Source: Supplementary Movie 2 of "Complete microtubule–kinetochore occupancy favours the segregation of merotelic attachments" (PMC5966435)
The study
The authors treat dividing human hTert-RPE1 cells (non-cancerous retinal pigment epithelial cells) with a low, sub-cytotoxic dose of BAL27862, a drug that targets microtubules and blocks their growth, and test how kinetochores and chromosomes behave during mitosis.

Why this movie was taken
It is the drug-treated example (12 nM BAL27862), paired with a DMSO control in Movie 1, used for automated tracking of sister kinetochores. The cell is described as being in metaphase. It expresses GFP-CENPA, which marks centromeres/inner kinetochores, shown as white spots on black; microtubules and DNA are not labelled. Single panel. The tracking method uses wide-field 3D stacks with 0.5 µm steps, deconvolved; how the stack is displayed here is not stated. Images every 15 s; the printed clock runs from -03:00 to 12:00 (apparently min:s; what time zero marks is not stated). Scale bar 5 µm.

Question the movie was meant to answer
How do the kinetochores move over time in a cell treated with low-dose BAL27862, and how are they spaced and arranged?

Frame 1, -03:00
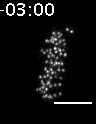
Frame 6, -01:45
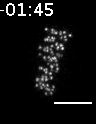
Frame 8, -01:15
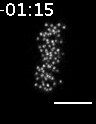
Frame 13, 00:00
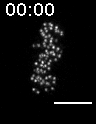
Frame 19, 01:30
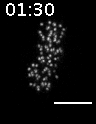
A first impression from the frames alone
The cell enters anaphase although its sister kinetochores look scarcely stretched. Seen: GFP-CENPA spots have a preferred spacing of about 0.65-0.68 µm along the spindle axis and none along the plate. The DMSO movie gave about 1.04 µm by the same measure (earlier notes). The plate still congresses, bends and parts into two sets. Established: the published rest lengths used in the notes are 0.8-0.93 µm, and checkpoint silencing need not require full tension. Inference: kinetochores with few or weakly pulling microtubules may still satisfy the checkpoint, so attachment is separated from stretch. A spacing below rest length is odd in itself. It could mean slack or compressed centromeres, drug-altered centromere chromatin, tilt of individual pairs, or mis-pairing in a crowded projection.

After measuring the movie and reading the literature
Barely stretched chromosome pairs still separate in anaphase
In one dividing cell given a low dose of a microtubule drug, paired chromosome attachment sites sit about 0.68 µm apart, against about 1.02 µm in one control cell, and the pairs still separate; this is a main result of the source paper and is plotted in its Fig. 3.

The first reader noticed that a cell on low-dose BAL27862 goes through anaphase although its sister kinetochores look hardly stretched. The observation holds in 1 of 1 drug-treated cell, against 0 of 1 control. It is already the source paper's result. The movie cannot test the cause: neither microtubules nor checkpoint proteins are labelled, the stack is projected, and rest length cannot be measured in this cell.

Image autocorrelation shows a compact side peak across the plate. In frames 1-12 it lies at 0.68 µm (0.66-0.69), against 1.02 µm (0.99-1.04) in DMSO. Scale and spot size match. Spot pair-correlation agrees, 1.59-fold at 0.68 µm along the axis and none along the plate, though the excess is weaker after frame 10. Simulated plates return planted values of 0.67-1.05 µm but not 0.50; loosened pairs give no such peak, nor do anaphase sets. Mis-pairing is therefore not the explanation. Strong tilt would need a plate nearly twice as thick as observed.

One correction is needed. The spacing is not constant over frames 1-22: it reaches about 0.72 µm by frames 11-15 and 0.79 at frame 17, then passes into fast separation, while DMSO stays nearly flat to frame 18. Frames 18-22 should not be called metaphase.

The best explanation rests on the paper. The drug reduces microtubules per kinetochore fibre, leaves rest length unchanged, and lets Mad2 and Mps1 clear normally. A value slightly below rest length need not mean compression: nocodazole cells centre on 0.77 µm, 80% within 0.70-0.87, and the plotted one dips to about 0.67.

The paper covers the case directly. Fig. 3d appears to show this cell. Fig. 3e plots a BAL27862 trace at about 0.62-0.70 µm rising to 0.79 at onset, much like mine; that it is this cell is inferred. Fig. 3f has 9 of 19 treated cells entering anaphase within the nocodazole range, so 10 did not: unstretched entry is a subset, not the rule. Supplementary Fig. 2c repeats the lower onset distance in a second line. Hec1-9A studies had reached the same principle earlier.

What remains is the gradual rise before onset. It is plotted in Fig. 3e and I saw no discussion of it. It is one cell, another treated trace does not show it, and uneven anaphase onset would explain it. It does not make a new finding.

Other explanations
Mis-pairing in a crowded projection (<0.03): loosened pairs and anaphase sets give no such axial peak. Whole-spindle tilt as main cause (<0.05): in simulation 0.80 µm needs about 40 degrees to read 0.67, with a plate s.d. of 1.5 µm; the observed s.d. is 0.8-0.9 through frame 19. This assumes a disc-like plate, as the EM cross-sections of Fig. 1a suggest. The DMSO plate is wider (1.0-1.4 µm) and may be tilted itself, which would make the real difference larger, not smaller. Centromeres compressed below rest length (about 0.05): not established; nocodazole cells centre on 0.77 µm, 80% within 0.70-0.87, and the plotted nocodazole cell dips to about 0.67. Our value is a projected mode, not a 3D mean. Drug-altered rest length (<0.03): contradicted by Fig. 2h. Magnification or display artefact (<0.02): checks.

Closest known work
Nearest: PMC5966435, the source (opened): same cell type, drug, dose, measure and conclusion, 19 treated cells tracked in 3D. Nothing of the main claim is left as new. PMC4686653 (opened) and PMC4686852 (opened): Hec1-9A HeLa cells satisfy the checkpoint with stable attachment without bi-orientation or tension; same principle, genetic means. O'Connell 2008 (not opened; cited): unreplicated genomes satisfy the checkpoint without inter-kinetochore tension. PMC12935310 (opened): RPE1 median sister distance 1.04 µm, slightly falling through metaphase, rising sharply as some pairs start anaphase; no BAL27862.

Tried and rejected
A first spot detector merged neighbours, finding about 55-70 of an expected 92 spots; replaced. Isolated mutual-nearest pairs were too few; one clear case, 0.63 µm in frame 1, the rest mostly detector-scale doublets. Individual sister pairs were not tracked between frames, so the spacing is a population mode in projection. Scale, tilt and mis-pairing were tested and rejected as main causes. Peaks after frame 22 are near noise and not interpreted. The idea that spacing always rises before onset in treated cells was dropped because of Supplementary Fig. 2b.

